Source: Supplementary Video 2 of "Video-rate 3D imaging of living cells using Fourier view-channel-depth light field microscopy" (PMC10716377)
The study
The authors build a microscope that records three angular views of a cell in one camera snapshot, and train a two-stage neural network (F-VCD) that first denoises the views and then computes a 3D volume from them. They apply it to organelles in cultured human U2OS cells.

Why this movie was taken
It shows selected small regions from live imaging of mitochondria at low light. The cells express Tomm20-EGFP, which marks the outer mitochondrial membrane; no drug treatment is mentioned. There are two rows, labelled by the authors "Fission" (top) and "Fusion" (bottom). Left column, "View": raw light-field view, grey. Middle, "F-VCD": network reconstruction of the same region, shown in blue (display colour). Right, "Tracking & Analysis": 3D rendering in a box, in which thin coloured lines probably are tracks. The printed clock runs from 400 to 4900 ms in the usable frames. Scale bar 2 µm.

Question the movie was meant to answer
How do the shape, position and connections of individual mitochondria change over a few seconds, and can these changes be followed in 3D?

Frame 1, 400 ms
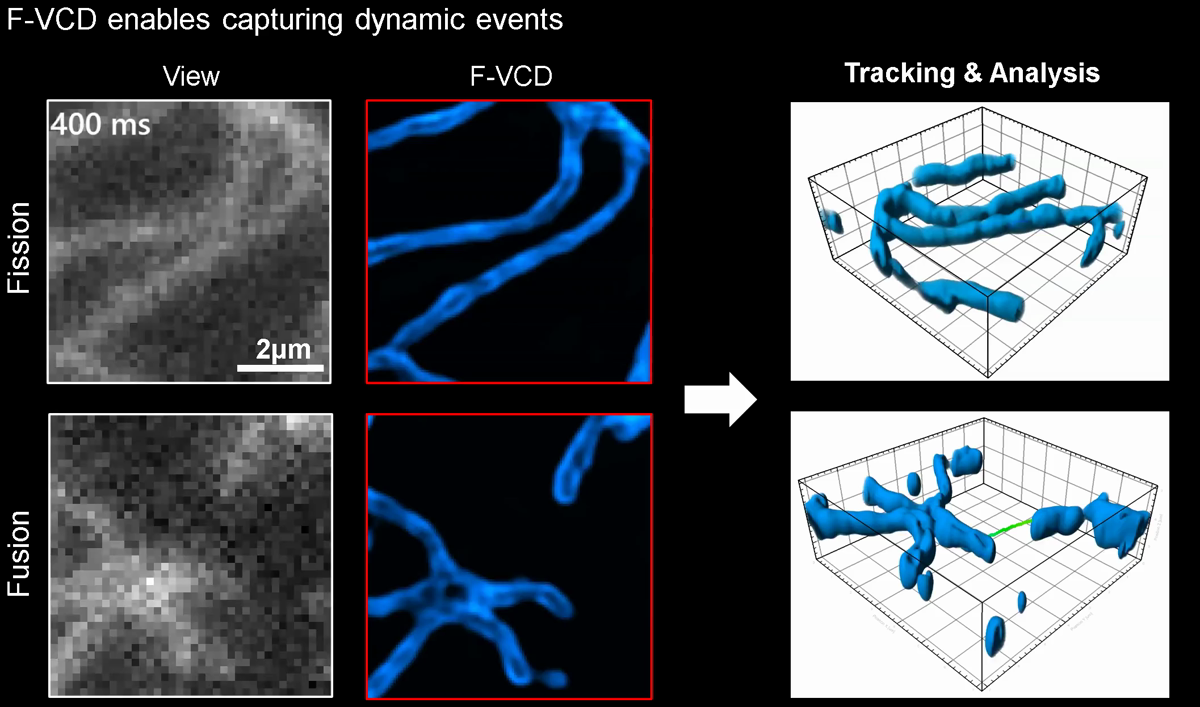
These U2OS mitochondria form a network of membrane tubes that cells constantly remodel. From other work, motors linked through Miro and TRAK pull the tubes along microtubules. ER and actin help constrict them before Drp1 cuts, while mitofusins join outer membranes and OPA1 joins inner ones. Fusion lets mitochondria share contents; fission lets them be distributed or damaged parts removed. The movie asks whether such changes can be followed in 3D over seconds. Tomm20-EGFP marks only the outer membrane, so it can show tubes parting or meeting, but not whether the inner membranes or matrix have divided or mixed.

In the fission region, the mitochondria are still long and continuous: two tubules about half a micrometre wide converge at one end, and one meets another mitochondrion at its far end. Their width varies slightly, but no break is evident. In the fusion region, several arms radiate from a branched hub, some with free tips, and a separate mitochondrion points its blunt end toward them across a gap of just under 2 µm, so fusion between them has not begun. The pale cores fit a membrane-only label, but the noisy raw view supports just the overall layout, so fine walls and narrowings rest on the network's reconstruction.

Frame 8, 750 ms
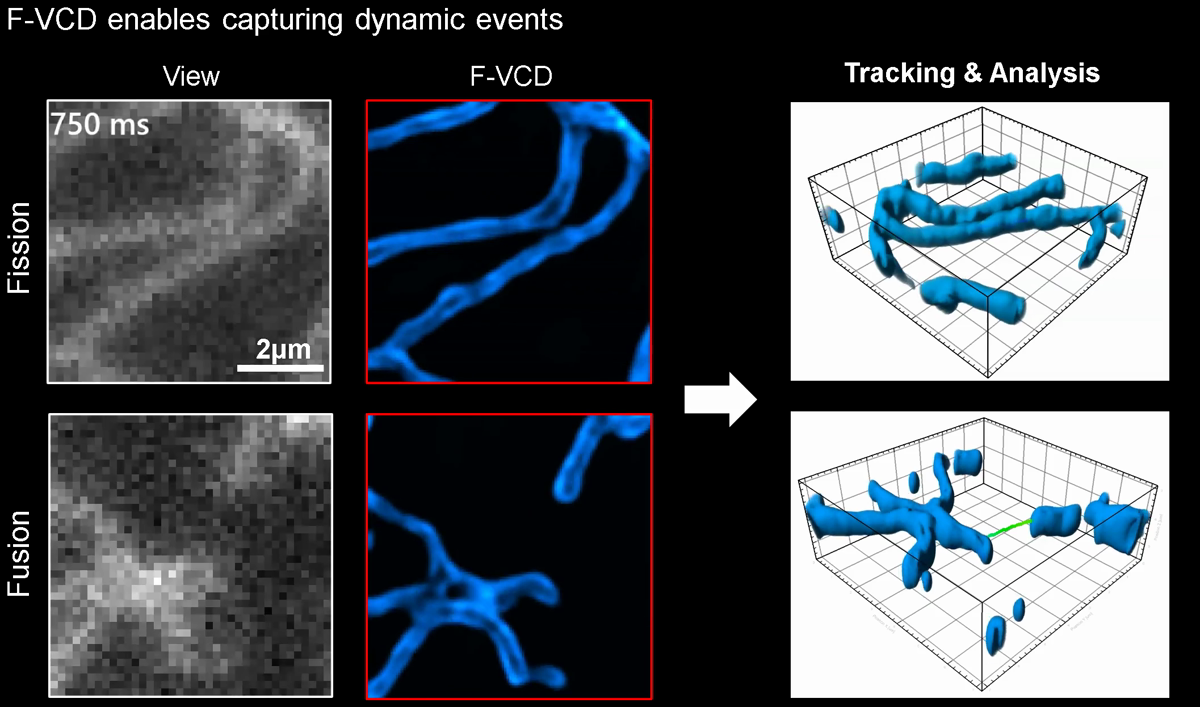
The network keeps its long connections over this third of a second, while two neighbouring mitochondria briefly approach and one free arm changes shape. In the fission region, the upper tubule's bend and the lower tubule close their gap, and a faint link spans it at about 600–700 ms before dimming again by 750 ms. This is probably a first close approach; the link is dimmer than either tubule, so neither docking nor membrane merging is shown. Both long tubules remain continuous. The lower one keeps a wider segment beside narrower stretches, which could be an early constriction, but width alone cannot show that Drp1 is acting. A faint strand breaks up in the 3D rendering, but a surface threshold could cause this, so I would not call it fission.

In the fusion region, the hub's arm nearest the separate mitochondrion draws in its downward-curling tip and becomes a shorter, blunter hook, shifting by a few tenths of a micrometre. That direction persists through the interval, so it is probably real movement, perhaps motor pulling or membrane tension relaxing along the tubule, though noise-driven reconstruction could exaggerate it. The facing mitochondrion hardly advances, and about 1.7 µm still separates the two. Mitofusins on opposing outer membranes can tether them only at near-contact, so this is still positioning, before any docking.

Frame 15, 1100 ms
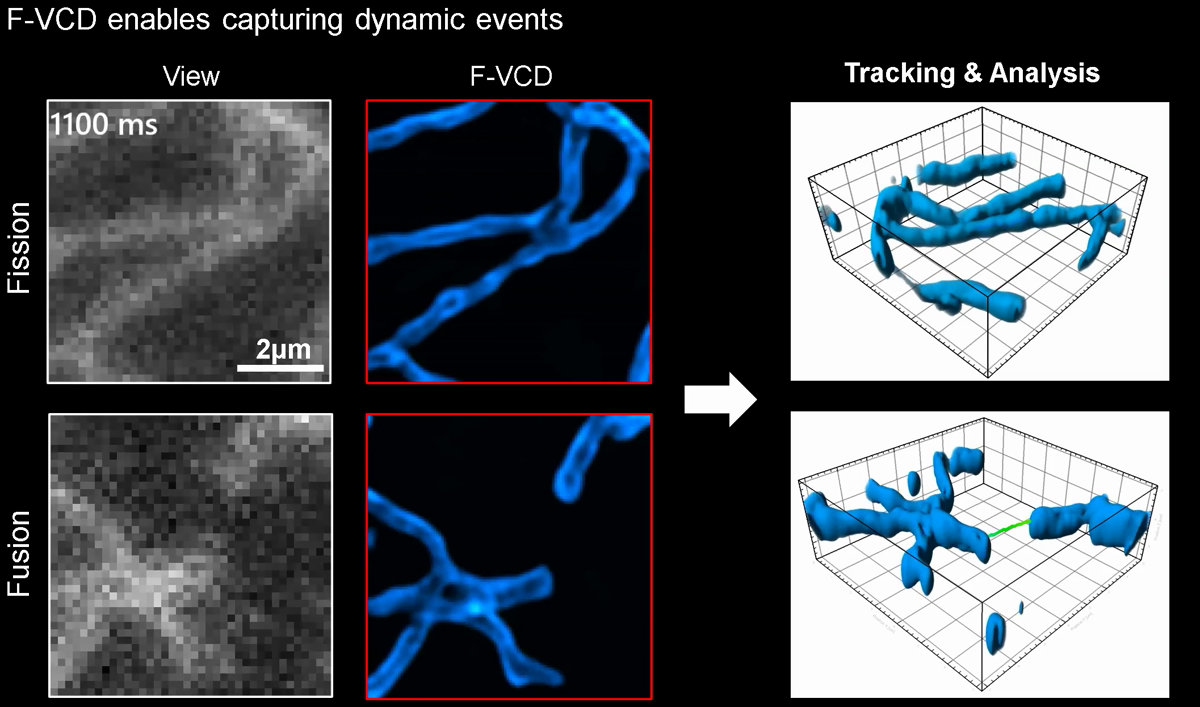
The main event is in the fission region, where two mitochondria come together before any division. The upper tubule's bend and the lower tubule close their narrow gap again, a stronger bridge appears by about 900 ms, and by 1100 ms they meet in a four-armed junction that persists. The bridge is now nearly as bright as the lower tubule's own narrow stretches, unlike the faint earlier link. This may be outer-membrane docking or the start of a brief fusion; in other cells, fusion is often followed soon by fission, the "kiss-and-run" pattern (PMC3359327). Tomm20 cannot show whether the membranes merged, and tubules pressed together or crossing at slightly different depths would look similar. The lower tubule also becomes more beaded, with narrow stretches beside its wider segment, but it has not been cut.

In the fusion region, the hub's hooked arm loses its curl and ends as a straighter, blunt stub, consistent with tension or motor pulling along it. Its partner stays almost still, leaving a gap near 1.6 µm, too far for mitofusins to tether.

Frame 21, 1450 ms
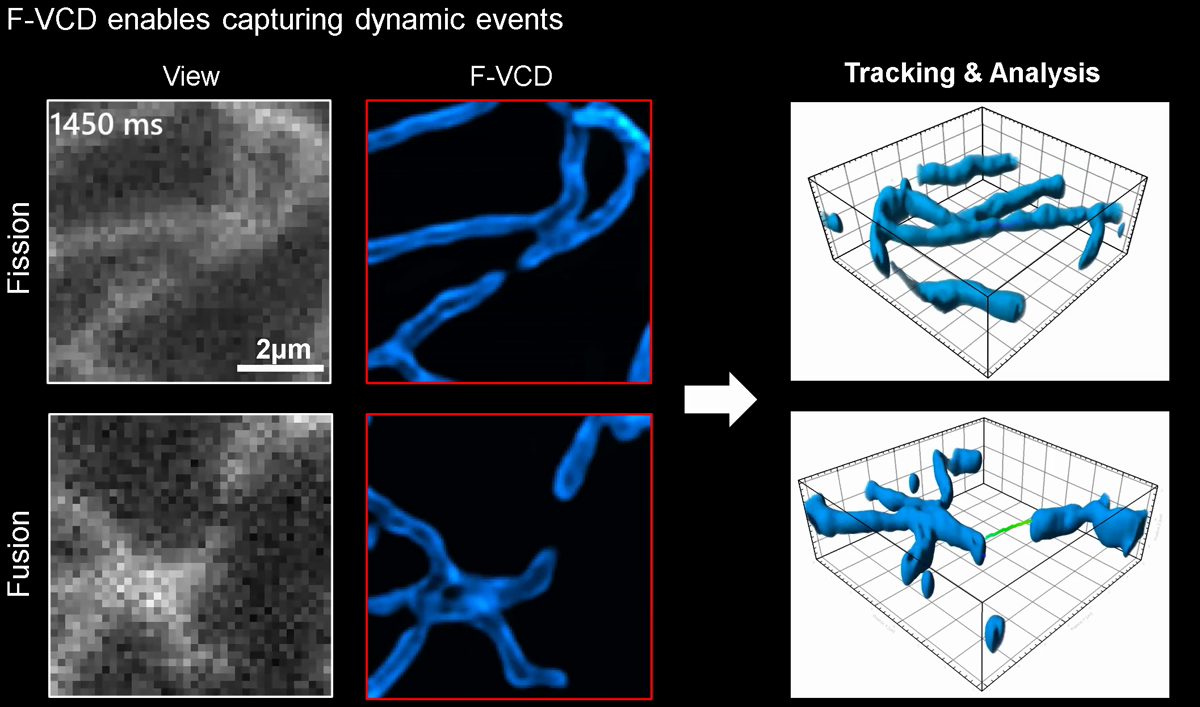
The lower tubule in the fission region now appears to divide, just beyond the four-armed junction it formed earlier. A narrow stretch there thins to a dim waist by about 1300 ms, and by 1450 ms two tapered ends face each other across a few tenths of a micrometre. A constriction that tightens and then parts fits Drp1-driven scission, though neither Drp1 nor ER is labelled and tension along the tubule could help it snap. A very thin neck could also fall below what the reconstruction shows, and the 3D rendering, which trails the reconstruction slightly in this region, does not yet test the gap, so the break needs to persist. The wider segment noted earlier has smoothed out, so its bead was not the cut site.

In the fusion region, the hub's blunt arm bends toward the separate mitochondrion, cutting the gap to about 1.2 µm while the partner barely moves. This roughly 1 µm/s swing is compatible with motor pulling, but mitofusin tethering is still out of reach.

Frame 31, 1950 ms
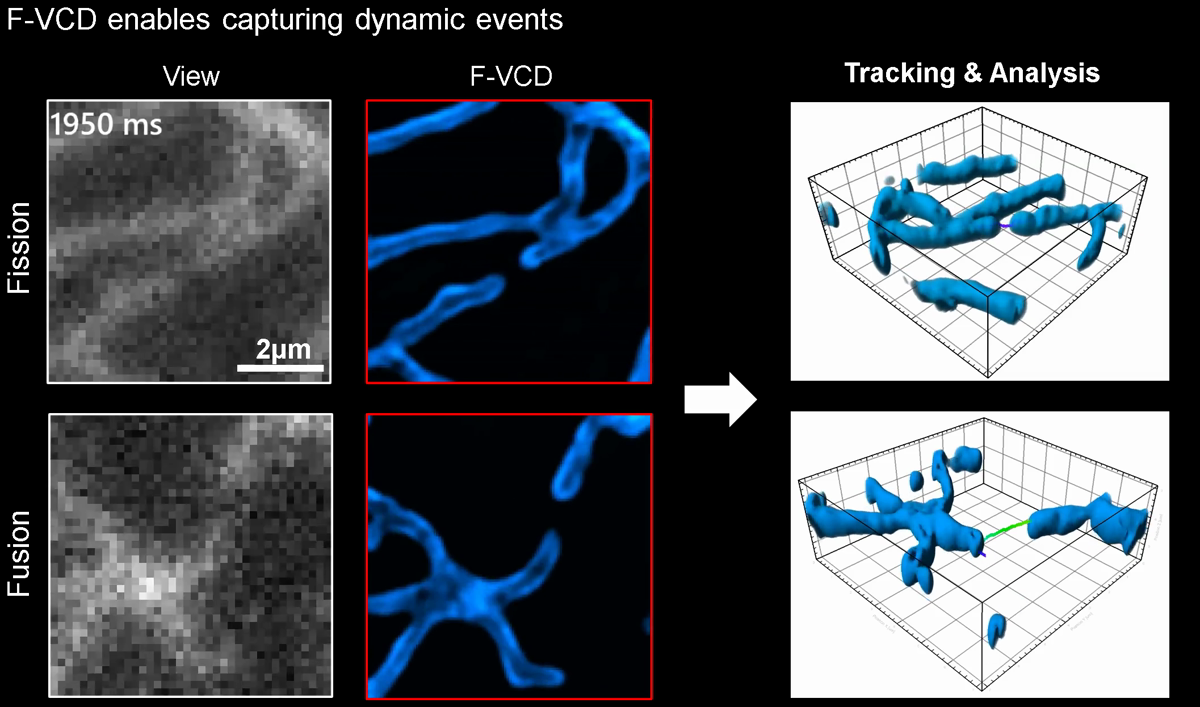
The lower tubule in the fission region parts, reconnects briefly and then separates again, with its ends pulling further apart. The gap seen at 1450 ms lasts to about 1650 ms, then a thin neck bridges the ends at 1700–1750 ms. Either a tether below the visible limit persisted or the reconstruction flickered; the raw signal there shows no matching rise, though this is a weak test. By 1850 ms the gap is dark again, and by 1950 ms about half a micrometre separates two rounded ends. The 3D rendering breaks too, from about 1550 ms, but it follows the same reconstruction with a short delay and so is not independent proof. Rounding and recoil fit outer membranes that have sealed and released tension, probably after Drp1 squeezed the neck, though simple pulling could also snap it. The four-armed junction survives, now carrying a short blunt stub.

In the fusion region, the hub's arm grows longer and slimmer and curves toward its partner, narrowing the gap to roughly 0.75 µm while the partner holds still. An arm that thins as its tip advances suggests pulling from the tip, probably by a motor. The outer membranes remain too far apart for mitofusins to tether.

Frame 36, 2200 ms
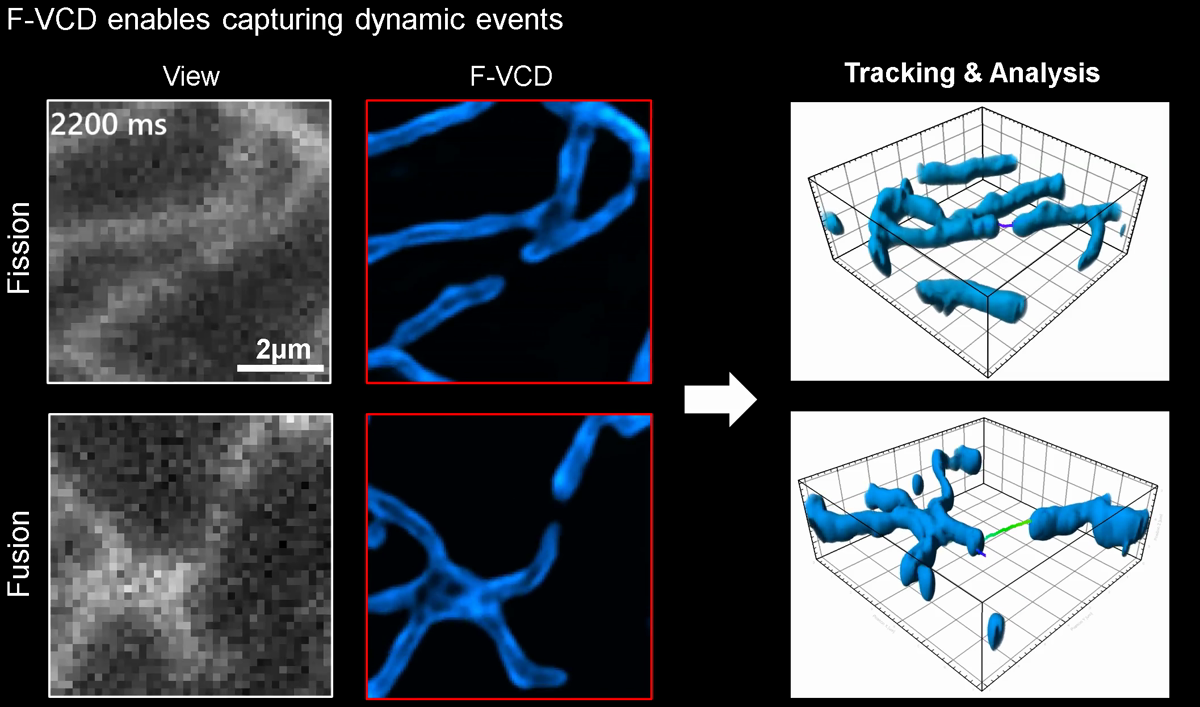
The divided mitochondrion stays divided, which strengthens the case for fission. Its two ends ease apart from about half a micrometre to about 0.65 µm without rejoining, so most of the recoil came with the separation itself and little tension seems left to release. The short stub still hangs from the four-armed junction. Persistence supports separation of the outer membranes, although a tether thinner than the reconstruction can show remains possible. The 3D break narrows near 2100 ms while the reconstructed ends stay apart; that rendering trails by about 0.3 s, so it probably replays the brief neck of 1700–1750 ms rather than showing renewed contact.

In the fusion region, the hub's arm holds nearly still, then extends late in the interval, trimming the gap to about 0.6 µm. Its tip becomes slimmer and straighter, pointing almost end-on at the partner, which scarcely moves. This slower, tapered advance again suggests pulling at the tip, probably by a microtubule motor, and it sets up an end-to-end encounter. Visible space still separates the two outer membranes, so neither mitofusin docking nor fusion is evident.

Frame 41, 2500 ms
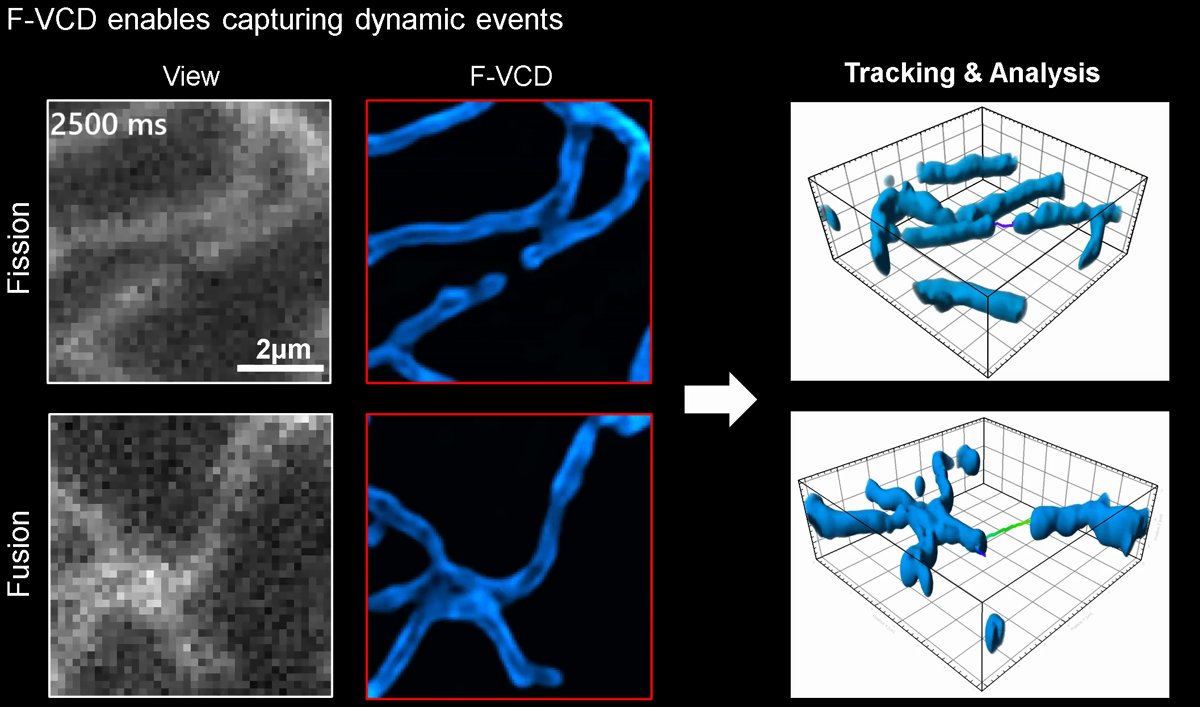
The hub's arm now reaches the separate mitochondrion, and the two become one continuous tubule, the first good evidence for the fusion this region was chosen to show. A slender neck bridges them end to end around 2300 ms, then fills out toward normal tubule width by 2500 ms. Widening is what an opening outer-membrane neck would produce as lipid and Tomm20 spread through it, probably after mitofusins docked the tips. Yet closing about 0.6 µm in roughly 100 ms is several µm/s, faster than microtubule motors usually carry mitochondria. A thin, dim tip probably already spanned part of the gap unseen, since the raw signal there had nearly reached its new level by about 2000 ms, though blur from the approaching tips adds to it. The 3D rendering still shows separation, but it has not yet shown the arm's swing of the past second either, so it is running late and is no evidence against contact. Tight docking or overlap remains possible, and inner-membrane fusion by OPA1 cannot be judged.

In the fission region, the cut ends stay apart, although their gap narrows to about 0.5 µm, further supporting division. The four-armed junction persists, though its bridge looks slimmer, too slight a change to call separation.

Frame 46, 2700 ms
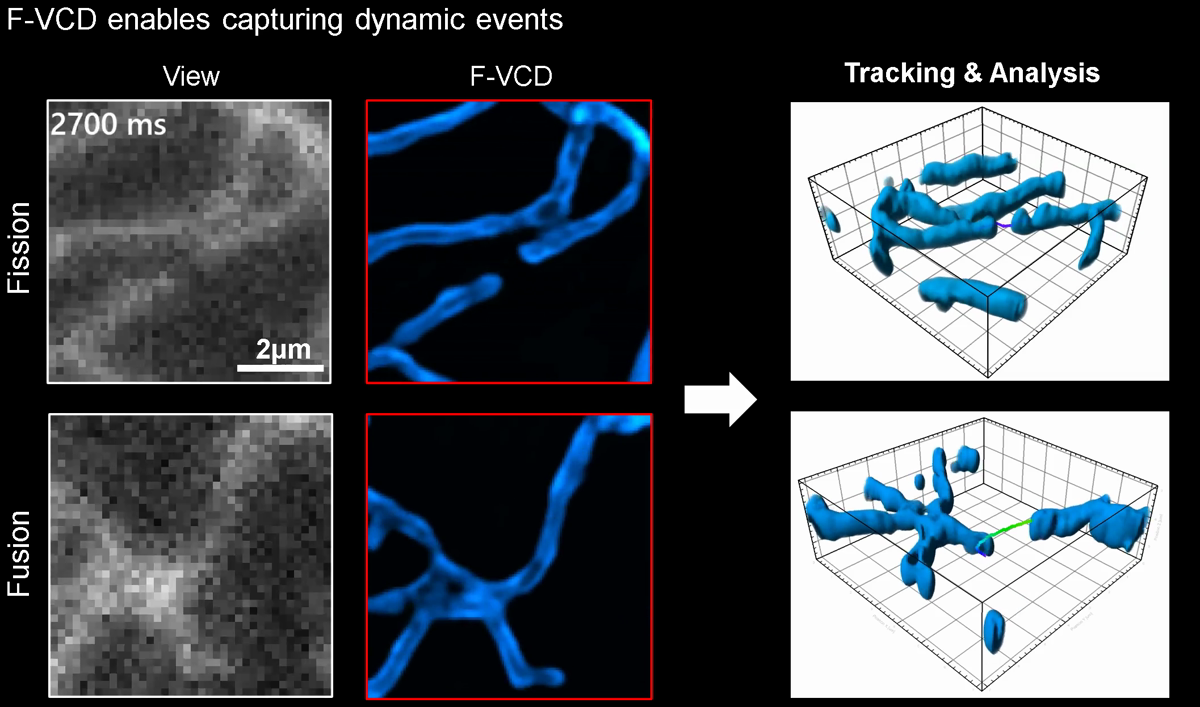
The contact between the two mitochondria in the fission region thins, but it does not clearly let go. Their bridge dims over about 150 ms, and at 2700 ms a narrow cleft lies between the upper tubule's bend and the lower tubule, with a faint link at one edge. The space is never as dark as the gap left by the cut, and it is close to what the reconstruction can resolve, so this may be a loosening of the contact or flicker. Contact lasting nearly 2 s with tubules staying side by side fits tethering or close apposition at least as well as a brief "kiss-and-run" fusion, and Tomm20 cannot decide between these.

The cut ends come as close as about 0.4 µm near 2550 ms and then part to about 0.65 µm, without a neck, so that division holds. In the fusion region, the joined arm stays continuous at near-normal width, which favours outer-membrane fusion over passing contact; the gap still drawn in the 3D rendering belongs to an earlier stage of the approach. A small rounded body beside another hub arm also comes to look attached to that arm, which could be a side branch curling into view or a second contact.

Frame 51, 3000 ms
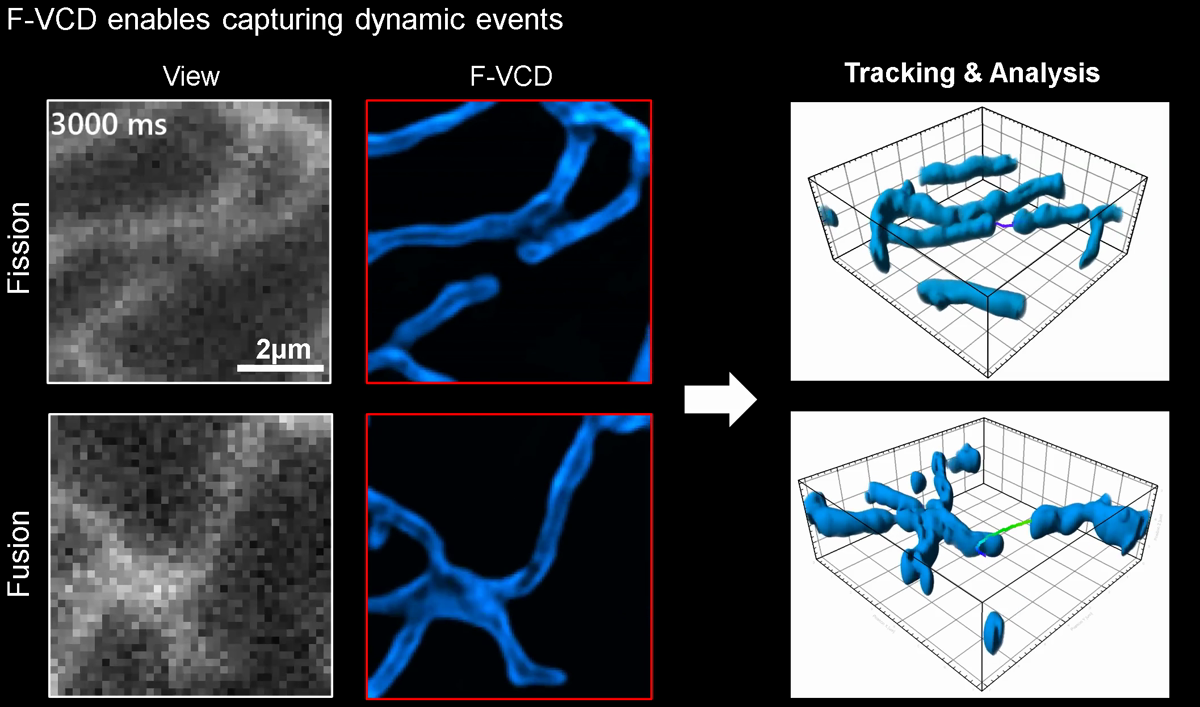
The two mitochondria in the fission region keep their contact. The thin cleft between them lasts only until about 2800 ms; a clearer bridge is back by 2850 ms, and a broad junction holds through 3000 ms. Because the tubules barely move as the cleft opens and closes, they probably stay closely apposed or tethered, with the narrow space hovering near what the reconstruction can resolve. Repeated brief contact is also possible, but renewed bridging does not show that the outer membranes fused. By contrast, the ends made by the cut move to about 0.75 µm apart, so that division has now held for roughly a second.

In the fusion region, the joined tubule remains continuous, and its smooth curve sharpens into a straighter arm meeting the hub at a corner. This could mean that tension now passes along the joined tubule, though the change is modest. The 3D rendering is only now showing the arm bend and reach, which the reconstruction passed through more than a second earlier, so its remaining gap does not argue against the joining.

